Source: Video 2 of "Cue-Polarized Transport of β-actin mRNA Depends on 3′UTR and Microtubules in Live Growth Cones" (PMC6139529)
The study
The authors film fluorescent RNA in living Xenopus laevis retinal ganglion cell axons and growth cones, and test how the guidance cue Netrin-1, the mRNA's 3′UTR and the cytoskeleton affect RNA movement.

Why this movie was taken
It appears to belong to the basic description of RNA behaviour, with no cue or drug indicated. Embryonic eye tissue was cultured on coverglass so that axons grew out. Red: Cy3 β-actin mRNA (by the label), seen as granules. Green: MitoTracker, live mitochondria, which also indicate the organelle-rich central domain of the growth cone. The white line outlines one axon and its growth cone. Single panel, spinning-disc confocal. No clock is printed; the paper gives 0.38 to 1 frame per second for its live imaging. The scale bar has no printed value (5 µm in the related figure panels).

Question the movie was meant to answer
How do RNA granules move in the axon and growth cone, and where are they relative to mitochondria?

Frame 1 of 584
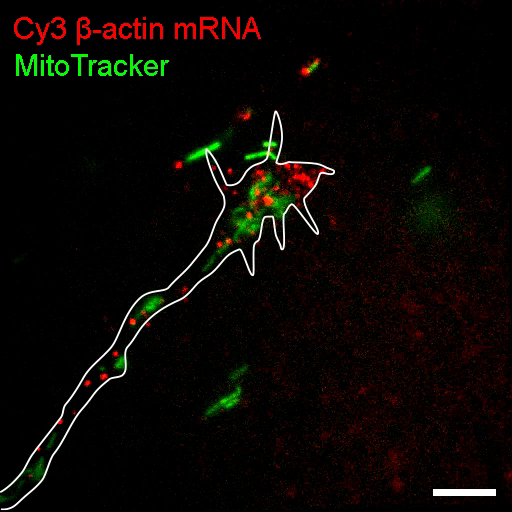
A retinal ganglion cell axon ends here in a growth cone, the motile tip that steers it, far from the cell body that makes most of its RNA. Such axons carry mRNAs packaged with RNA-binding proteins into granules. From other work, motors haul these over long distances along microtubules, and actin governs shorter movements and anchoring near the edge. Granules delivered this way can supply local protein synthesis, and β-actin made in the growth cone is linked to turning. Mitochondria travel the same microtubules and may provide ATP for translation. The movie asks how granules move and whether they keep company with mitochondria; the label says β-actin mRNA, although the RNA may be a pan-labelled endogenous pool.

At the start, the shaft holds sparse, separate granules, several beside mitochondria that sit in its wider stretches. In the growth cone, mitochondria crowd the central domain, with granules interspersed and some overlapping them. A dense granule cluster lies beyond, toward the leading edge, where almost no mitochondria reach, so RNA already occupies territory these organelles do not. Overlap at this resolution shows proximity, not attachment, and one frame cannot separate moving from docked granules. Mitochondria and granules outside the outline probably belong to neighbouring processes.

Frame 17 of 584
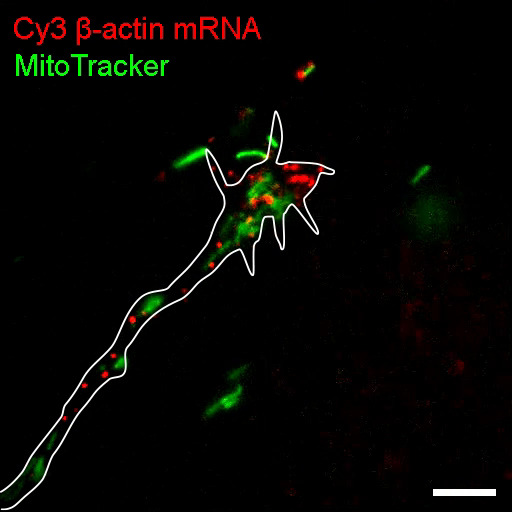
RNA granules here show at least two behaviours: a minority travel while most stay confined. At the neck of the growth cone, one of two neighbouring granules leaves the rear of the central domain and runs back toward the axon, ending roughly 2 µm away if the bar is 5 µm, while a granule remains near the original spot. The traveller moves late and in one direction, which suggests a minus-end motor such as dynein on axonal microtubules, though neither is labelled. So granules also leave the growth cone; delivery is not one-way.

Shaft granules only shift slightly, some forward and some back, as expected of tethered or briefly captured cargo. The cluster near the leading edge keeps its place with minor rearrangement, still without mitochondria, so its retention there probably does not depend on them.

In what is probably a neighbouring process, a mitochondrion and granules drift the same way, but one granule covers more distance, arguing against simple co-transport.

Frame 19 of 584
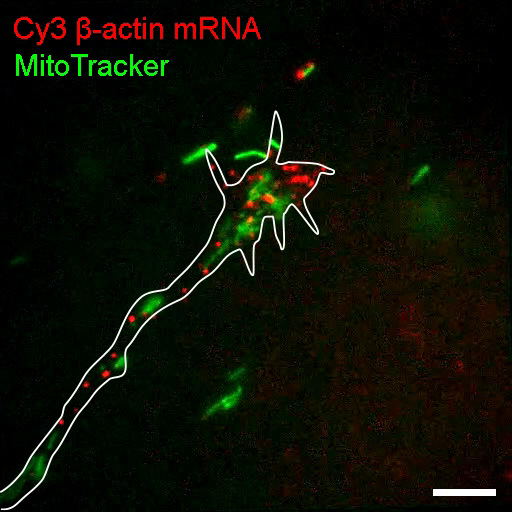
The granule that left the rear of the central domain is still travelling back toward the axon, moving in the same direction at both steps and covering about 0.7 µm in all if the bar is 5 µm. Its neighbour at the neck barely moves. This persistence supports the earlier guess of dynein-driven transport on microtubules, since diffusion would be expected to wander. A granule far down the shaft also shifts rearward by about 0.4 µm while one nearby creeps slightly forward, so granules on the same stretch of axon are probably moved or held individually.

Next to the outlined growth cone, a mitochondrion slides along its own axis while a small granule ahead of it moves the opposite way, until the two can no longer be told apart. An encounter like this can create overlap without attachment. The leading-edge cluster stays in place. The faint haze that appears also covers empty coverglass, so it does not report RNA release.

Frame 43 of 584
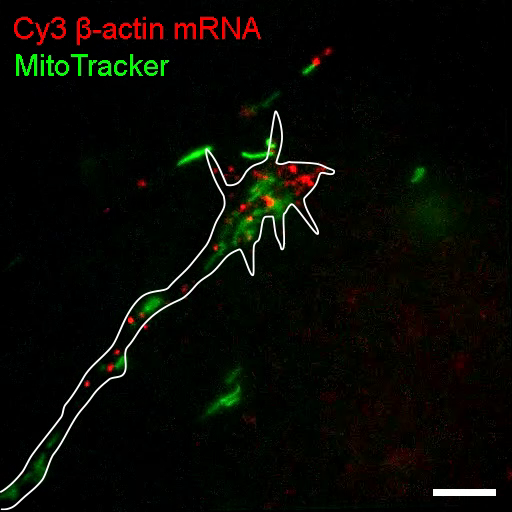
Dynein-like rearward transport probably continues in the axon while most RNA stays held locally. The granule that left the neck reaches a slower one in the shaft and merges with it optically. Afterwards a dim granule remains there and another appears about 3–4 µm farther back, beside the mitochondrion in the swelling. The traveller probably passed and continued, though the two could have swapped roles. Far down the shaft, another granule runs about 4–5 µm rearward, then is lost from view. Between these runs, two granules near a stationary mitochondrion creep roughly half a micron toward the growth cone and others hardly move, so neighbouring granules are controlled individually.

Beyond the growth cone, in a separate process, a granule slides past a nearly still mitochondrion from one end to the other while a second moves on ahead. That weakens stable tethering to this mitochondrion, but both may follow one track. The leading-edge cluster rearranges without dispersing, consistent with local retention, perhaps on actin.

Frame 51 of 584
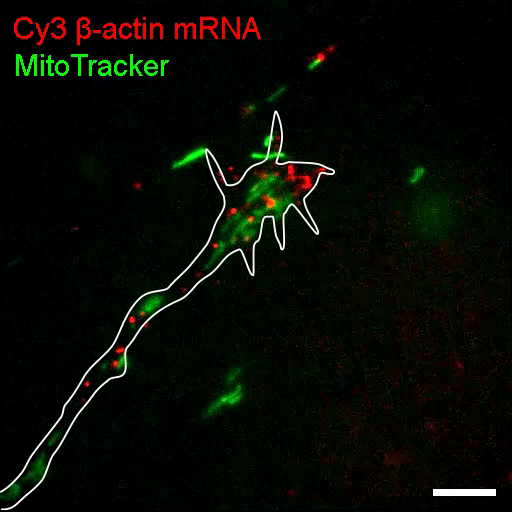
Long-range transport continues rearward in the axon beside much slower movements. The granule that left the neck runs past the nearest swelling and its mitochondrion without stopping there, covering about 3 µm (if the bar is 5 µm), and ends against a slower granule at the next swelling; a dimmer granule follows along the same side of the shaft. Since leaving the neck it has covered roughly 12 µm in one direction, which diffusion would not produce. At that swelling, two granules inch up to 0.5 µm toward the growth cone, and one now overlaps the mitochondrion, so overlap here arose by arrival.

In the growth cone, a granule beside the central mitochondria creeps rearward by about 0.8 µm, while the brightest granule overlapping mitochondria stays put. The slow mover may be on a microtubule or carried by actin retrograde flow; this movie cannot tell which.

In neighbouring processes, a dim granule covers about 2.8 µm in one direction while a brighter one nearby shifts only 0.4 µm. Beyond the growth cone, the granule that had slid past a mitochondrion now advances with it, about 0.5 µm, still at its tip. This leaves transient attachment possible, though a shared track would look alike.

The leading-edge cluster does not disperse, further supporting local retention.

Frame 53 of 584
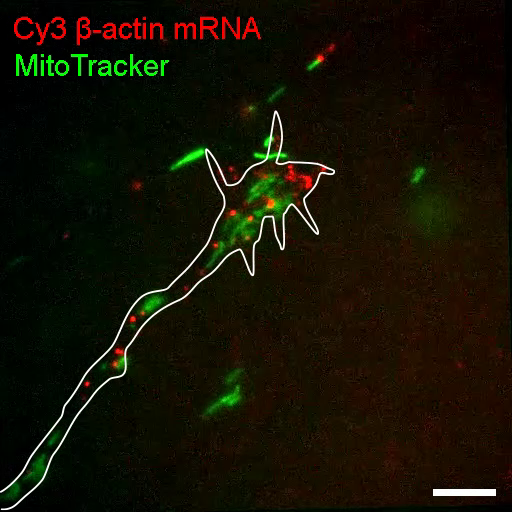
Long-range RNA transport continues over this short interval, while most granules stay confined. In a probable neighbouring process beside the axon, the dim granule keeps its direction and covers about 0.9 µm in two nearly equal steps (if the bar is 5 µm). The brighter granule nearby barely moves. Such an even, persistent run again favours a motor on microtubules over diffusion, although without a visible outline its polarity, and so the likely motor, is unknown.

Inside the axon, the two faint granules at the growth cone neck creep about 0.2–0.3 µm forward, while the slow granule in the central domain slips about 0.2 µm rearward. These small opposing shifts argue against drift of the whole axon, but lie near the limit of what can be tracked.

Beyond the growth cone, the granule remains at its mitochondrion's tip as both nearly stop. The leading-edge cluster stays put but looks more broken up, so the denser packing noted earlier was probably transient or partly a contrast effect.

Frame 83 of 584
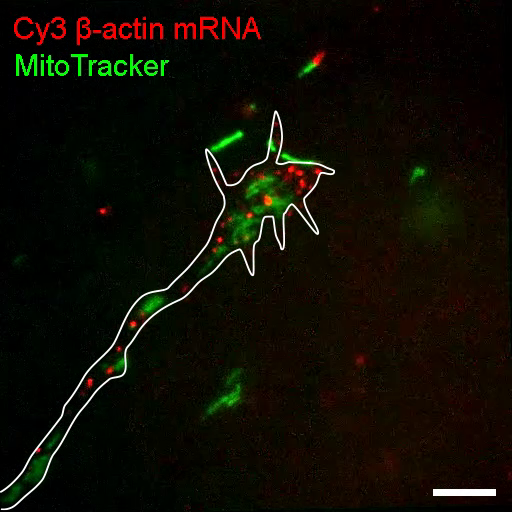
RNA granules switch between being held and being transported. Beside the central mitochondria, a granule that had stayed put abruptly starts rearward, covers about 2.5 µm (if the bar is 5 µm), fastest at first, and nears an almost stationary granule at the neck. In a probable neighbouring process, the brighter granule, formerly almost still, creeps about 0.9 µm one way, then reverses and runs about 4 µm the other. A pause followed by a directed run suggests release or motor activation; reversal suggests competition between kinesin and dynein, though track polarity is unknown there.

Mitochondria travel too: one beside the growth cone slides about 3 µm along its axis, then slows. Beyond it, a dim mitochondrion catches up with the one at the RNA granule until they are indistinguishable, so either fusion or overlap is possible. In the shaft, a granule slips rearward off a stationary mitochondrion, showing that such overlap can be temporary.

The leading-edge cluster loosens into separate granules but stays local, so retention need not require tight clumping.

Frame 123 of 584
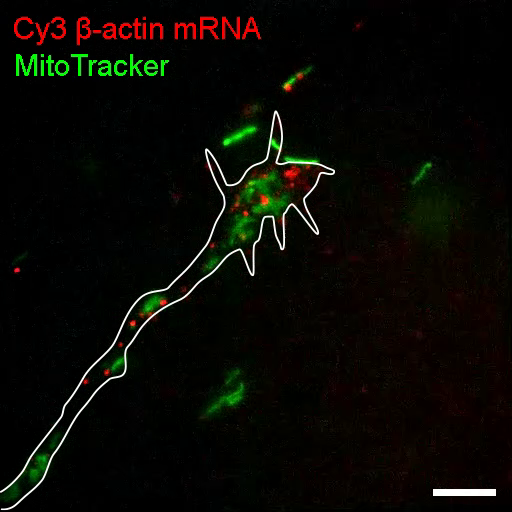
The axon carries RNA in both directions at once. A granule far down the shaft runs toward the growth cone in nearly even steps, passing slower granules and the mitochondrion in the lower swelling without stopping. It covers about 14–15 µm (5 µm bar) and reaches the front of the mitochondrion in the swelling nearest the growth cone, suggesting plus-end transport by a kinesin-type motor. A neck granule moves rearward about 8 µm to the same mitochondrion and dims as it overlaps it. There the two meet and pass: the forward granule slides along the side of the mitochondrion while the rearward one is left behind it. Opposite runs that cross on one stretch argue against bulk flow and show that one cargo need not block another.

In the neighbouring process, the granule that had reversed runs about 8 µm farther, then decelerates and stalls, probably by motor detachment or docking. Beyond the growth cone, the granule slides from one mitochondrial tip to the other, outpacing the mitochondrion, while a second separates and lags; this weakens stable attachment.

The brightest central granule stays over mitochondria, and the leading-edge cluster packs together again, so its packing fluctuates while retention persists.

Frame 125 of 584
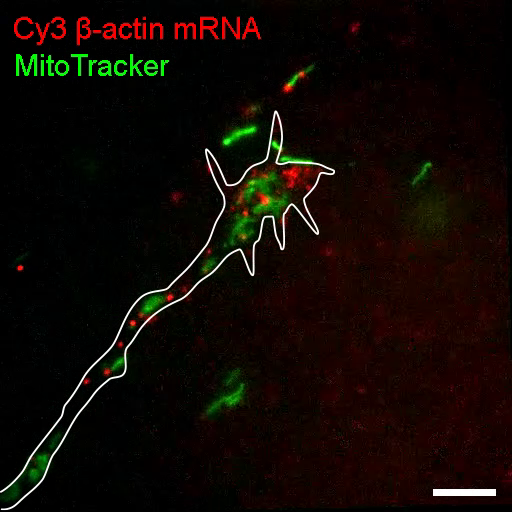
Forward RNA transport continues past the swelling nearest the growth cone. The granule at the front of that swelling's mitochondrion advances about 0.7 µm (5 µm bar) in two nearly equal steps and separates from it, while the mitochondrion stays put. It is the long-distance forward traveller, which slid along the side of this mitochondrion without stopping, so overlap with the organelle did not capture it.

At the neck, another granule slips about 0.5 µm rearward, mostly in the second step, as the mitochondrion beside it shifts slightly the same way. They may share a track, or the neck itself may be shifting. Other shaft granules barely move, again favouring individual control.

In the neighbouring process, the stalled granule creeps about 0.35 µm, so it is not fully anchored. Beside the growth cone, a mitochondrion slides about 0.4 µm along its axis. The leading-edge cluster stays local; its apparent spread accompanies a field-wide background rise, so it is not evidence of RNA release.

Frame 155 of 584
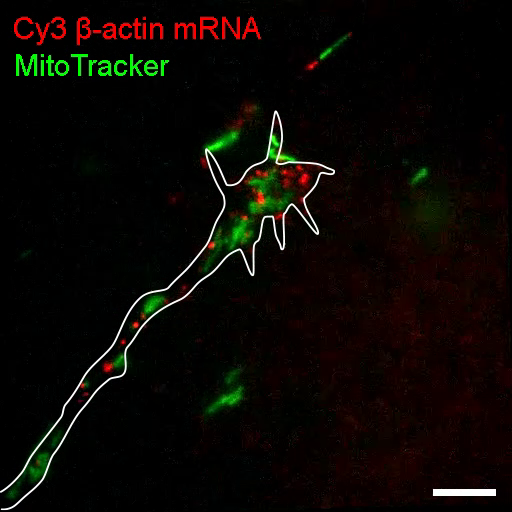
The axon now delivers RNA to the growth cone. The granule that left the mitochondrion in the nearest swelling keeps moving forward, crosses the neck in about 6 µm (5 µm bar), hesitates once near the end and slows at the rear of the central domain. This fits plus-end, kinesin-type transport, with the slowing perhaps marking where microtubules splay or cargo is captured. Behind it, the granule it had crossed resumes its rearward run, probably covering about 5 µm and ending over a slower granule beside the next mitochondrion.

Beyond the growth cone, the granule at the mitochondrion's tip first stays behind, then runs back toward the growth cone while the mitochondrion advances about 3–4 µm the other way. A second granule creeps forward, too slowly to keep up. These partings show that neither was stably tethered to it.

In the neighbouring process, the stalled granule first drifts back slightly, then restarts and leaves the field, so the stall was a pause. The brightest central granule stays with the mitochondria, and the leading-edge cluster again loosens without leaving.

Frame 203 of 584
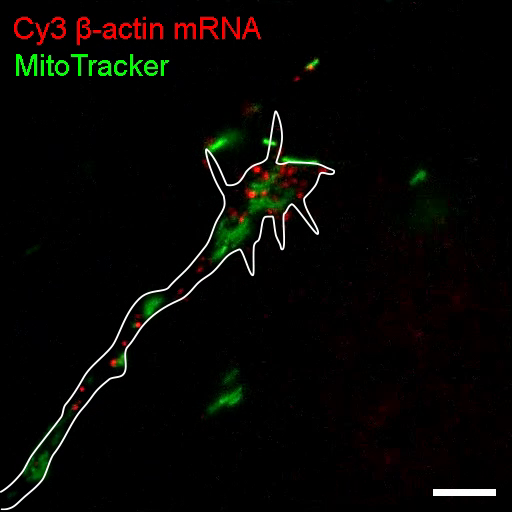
The growth cone takes in the granule delivered along the axon while RNA thins at its front. From the rear of the central domain the granule advances about 7 µm (5 µm bar) along the side of the mitochondrial mass, slows progressively and stays near the front flank. Kinesin-type transport ending in capture, perhaps on actin, is plausible. Meanwhile the leading-edge cluster dims and spreads inward: the share of growth-cone RNA signal in the mitochondria-poor front falls from nearly half to about a quarter. Actin retrograde flow or retraction of the margin beneath the fixed outline could carry it inward, though loss of focus would also dim it.

At the rear of the growth cone, a granule overlapping a mitochondrial clump appears to slide about 3 µm toward the neck with it, so some RNA may briefly share a ride. In the shaft, the overlapping pair beside the mitochondrion separates: one granule continues rearward 3–4 µm while the other shifts slightly forward.

Beyond the growth cone, the dim mitochondrion separates and leaves while the bright one slips back toward the granules, so their merging was probably overlap, not fusion. One granule ends overlapping the bright one as another parts from it.

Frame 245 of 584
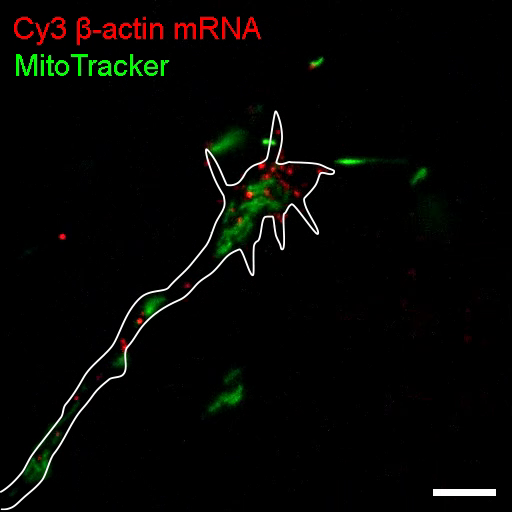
Release and capture continue to govern RNA in the axon. At the neck, a granule held for most of the interval starts rearward late, covering about 1.8 µm (5 µm bar). Farther down the shaft, another moves rearward about 2.5 µm in stages, while its neighbour goes about 2 µm rearward and then partly returns, as cargo with opposing motors would. Between them and the neck, a bright granule leaves a stationary mitochondrion and advances about 1.5 µm to join a slower granule. Mitochondrial overlap is again temporary here.

In a probable neighbouring process, one granule moves about 2 µm off the mitochondrion beside the growth cone, then comes back to it. A brighter one later enters the field and runs toward the growth cone, about 5–6 µm in even steps, fitting motor transport.

The mitochondrion along the leading border slides steadily about 4 µm and past the growth cone, drawing out a thin leading extension. Motors probably pull its front faster than its body follows.

At the leading edge, the cluster loosens but stays, as does the granule delivered earlier. One dim granule ends partway along a filopodium, so some RNA may enter actin-rich protrusions, though a single sighting is weak evidence.

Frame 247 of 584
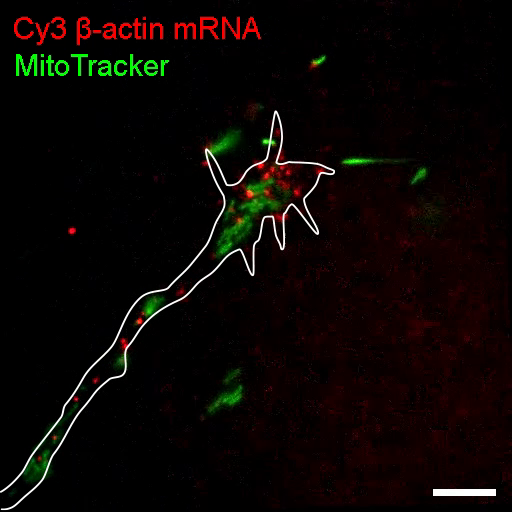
Individual motors are still moving selected RNA rearward while neighbouring cargo stays held. The granule released at the neck continues toward the axon, covering about 0.7 µm (5 µm bar), with the second step longer than the first, consistent with a dynein-driven run gathering pace. Farther down the shaft, two more granules creep rearward by about 0.4 µm, but one lying between them stays almost still, as do the granules around the nearest mitochondria. Flow or drift of the whole axon would have carried all of them.

In the neighbouring process, the bright granule keeps its direction for about 0.9 µm in nearly equal steps, again fitting motor transport. The mitochondrion past the growth cone's leading border advances about 0.5 µm, with its body now roughly keeping pace with the thin front extension.

The dim granule in the filopodium persists in place, though faintly, which modestly strengthens that sighting. The leading-edge cluster stays put; the haze over empty coverglass is background, not released RNA.

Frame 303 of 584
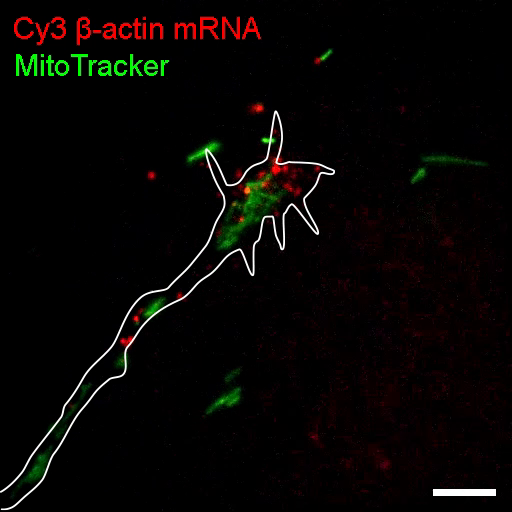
Long-range RNA transport again passes a mitochondrion on what looks like the same track. In the neighbouring process, the bright granule covers about 18 µm (5 µm bar), slowing midway before accelerating past the growth cone's flank. The mitochondrion there slides about 3.5 µm the opposite way with a second granule at its front. When runner and mitochondrion meet, the second granule parts from the organelle and keeps going in its original direction, while the mitochondrion reverses by about 2 µm. So a granule can move with a mitochondrion and then leave it, although the two granules could have swapped identities as they overlapped. This fits separately controlled motors.

In the axon, the granule released at the neck has probably stalled, and those beside the swellings barely move. The farthest shaft stretch loses most of its granules, at least one of them by running rearward out of the field.

The mitochondrion beyond the leading border advances another 6 µm, passing a stationary one. The filopodial granule stays put throughout, strengthening that sighting. Near the base of that filopodium, leading-edge granules gather late into a brighter clump, while the brightest central granule remains over mitochondria.

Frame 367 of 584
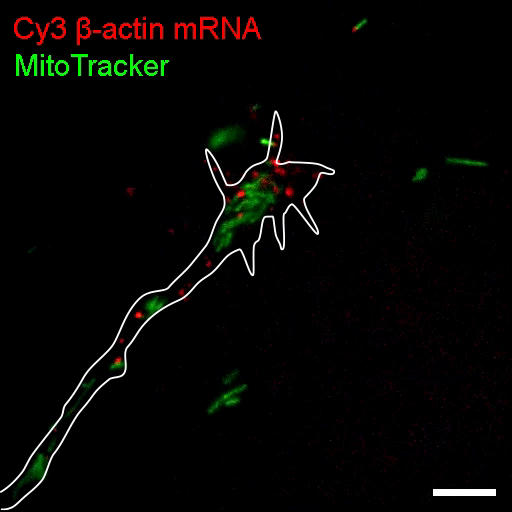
One axonal granule reverses direction. In the shaft, one of a close pair moves about 2 µm forward (5 µm bar) alongside the nearest swelling, pauses, then runs about 5 µm back and ends over the mitochondrion in the next swelling. A single granule doing both suggests opposing motors on one cargo. Behind the neck, a dim granule runs about 3 µm rearward and joins a slower one.

In the process beyond the growth cone, the bright runner covers about 13 µm, slows as it overtakes a nearly still mitochondrion, then leaves the field. Another granule stays at that mitochondrion's rear tip as it later advances about 4 µm, much of it in a late burst. Shared movement at constant spacing makes attachment more plausible for this granule than for those seen parting earlier, though a shared track or an identity swap during overtaking remains possible.

In the growth cone, the brightest central granule moves little while the mitochondria around it rearrange and their overlap fades, so its retention probably does not depend on that overlap. The leading-edge cluster resolves into separate granules but remains. The filopodial granule also remains, about half a micron nearer the base.

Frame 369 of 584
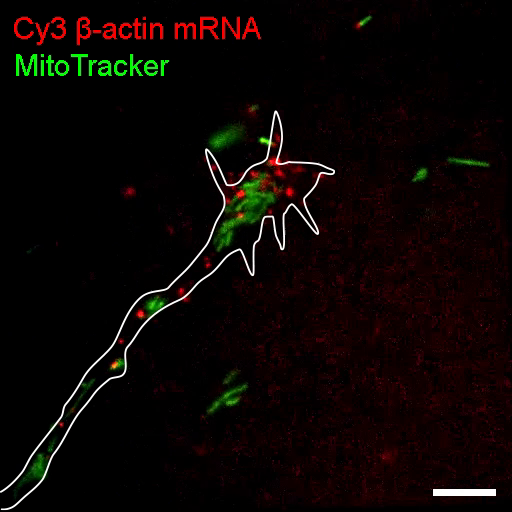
Slow, individually controlled RNA movement continues in the axon while growth-cone RNA stays held. Far down the shaft, a granule moves about 0.7 µm toward the growth cone (5 µm bar), mostly in the first step. In the next swelling up, another slips about 0.4 µm rearward and lies more fully over a nearly still mitochondrion, so this overlap increases by granule movement. Their opposite directions argue against drift of the whole axon, although shifts this small could reflect either motors or loose confinement.

In the process beyond the growth cone, the granule at the mitochondrion's rear tip advances with it by about 0.5 µm, keeping their spacing. This modestly strengthens the case for attachment, but a shared track or movement of the process itself would look alike.

The brightest central granule, leading-edge cluster and filopodial granule remain in place. The brighter haze also covers empty coverglass, so it does not indicate RNA release.

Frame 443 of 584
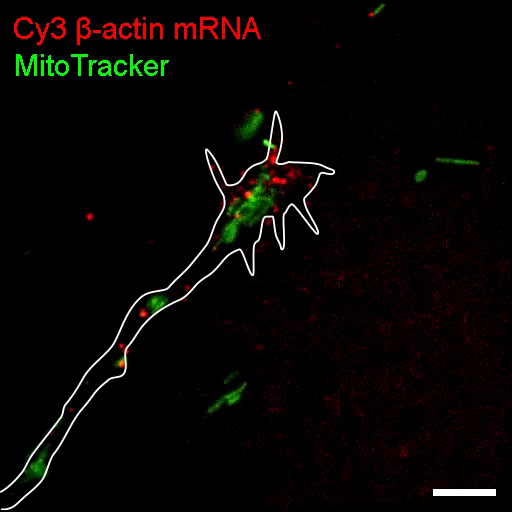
RNA traffic runs both ways along the axon. A dim granule starts between the neck and the nearest swelling and runs about 16 µm (5 µm bar) rearward, passing both swellings' mitochondria and the granules beside them, as a dynein-type run would. Coming the other way, a granule far down the shaft advances about 6 µm, hesitating partway, to the swelling where another granule already overlaps a mitochondrion. After they merge there, one granule slips about 1 µm forward off the mitochondrion, so overlap is again temporary. At the neck, two more dim granules advance 3–5 µm to the rear of the central mitochondria, probably by kinesin-type transport.

In the neighbouring process, the bright granule first stays nearly still, then runs about 3.5 µm rearward, again fitting motor activation after a pause. Beyond the growth cone, the granule at the mitochondrion's rear tip advances with it another 1.3 µm at constant spacing, further favouring attachment.

In the growth cone, overlap at the brightest central granule returns as mitochondria rearrange. An isolated granule at the front margin leaves its place, probably moving inward into a brighter clump, and the filopodial granule slips about 0.6 µm toward its base, perhaps by actin retrograde flow. Retention there is therefore regional, not fixed.

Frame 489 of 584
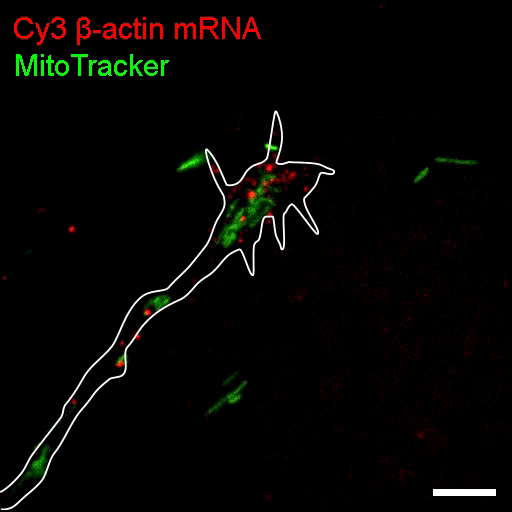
RNA and mitochondria again behave as separately regulated cargoes. In the neighbouring process, a mitochondrion slides about 5–6 µm (5 µm bar) rearward past the growth cone, while the bright granule farther along waits, then runs about 1.8 µm the same way late in the interval. Over the same period at least two dim granules run the opposite way past the growth cone, one behind the other, for about 8 µm or more. If all share a track, these directions and timings point to individual motor activation rather than movement of the process.

Beyond the growth cone, the mitochondrion with the granule at its rear tip moves out of the field with the two still close together, which modestly favours attachment.

In the shaft, one of a close pair advances about 1.4 µm, mostly early, as its partner and the granule over the nearby mitochondrion hardly move. Farther back, a granule jiggles both ways, as loosely tethered cargo would.

The leading-edge clumps loosen again without RNA leaving the region. The brightest central granule stays put while mitochondrial threads rearrange around it. A granule remains in the filopodium nearer the axon, so not all filopodial RNA is cleared inward.

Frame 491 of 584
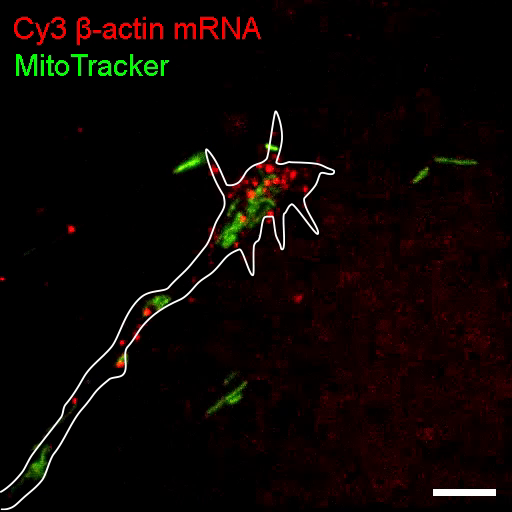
Most RNA stays held over this short interval while a few cargoes creep, so retention again looks like the default state, with movement as the exception. In the growth cone, a small granule beside the rear of the central mitochondria slips about 0.4 µm toward the neck (5 µm bar), keeping its direction at both steps. It could be dynein-driven or carried by actin retrograde flow; so short a movement cannot decide. The brightest central granule, the filopodial granule nearer the axon and the granules at the shaft mitochondria barely move, which argues against drift of the whole growth cone.

In the neighbouring process, the mitochondrion continues rearward by about 0.3 µm, while the bright granule that had just run the same way is almost still. That supports separate motor control if they share a track.

The leading-edge granules look brighter and more numerous, but the signal rises over empty coverglass too, so this shows neither RNA arrival nor release.

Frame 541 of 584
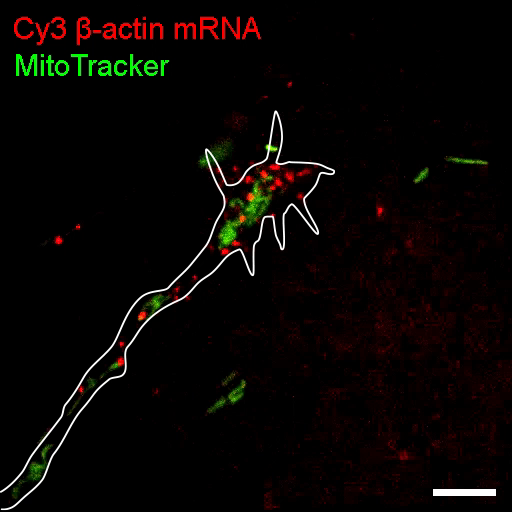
One granule leaves the growth cone while another is delivered, and the two meet at the neck. A small granule runs about 4 µm (5 µm bar) rearward from the back of the central mitochondria and pauses behind the neck. A brighter granule leaves its place between the two nearest swellings, slides past the mitochondrion without stopping and reaches the pausing one. After brief overlap the bright granule continues to the rear of the central mitochondria, about 11 µm in all, and a smaller one moves on rearward. Difference in brightness suggests they passed each other, though an identity swap is possible. This again fits kinesin- and dynein-type motors working on one stretch of axon. Granules at the swelling mitochondria hardly move.

In the neighbouring process, the bright granule slows, stalls after about 2 µm rearward and drifts slightly back. Dimmer ones come from behind and pass it toward the growth cone, so a stalled granule need not block the track. The mitochondrion nearby reverses, moving about 2 µm forward.

The brightest central granule stays put. Leading-edge granules spread, and a few now lie between filopodia outside the fixed outline, perhaps because the membrane edge there has moved.

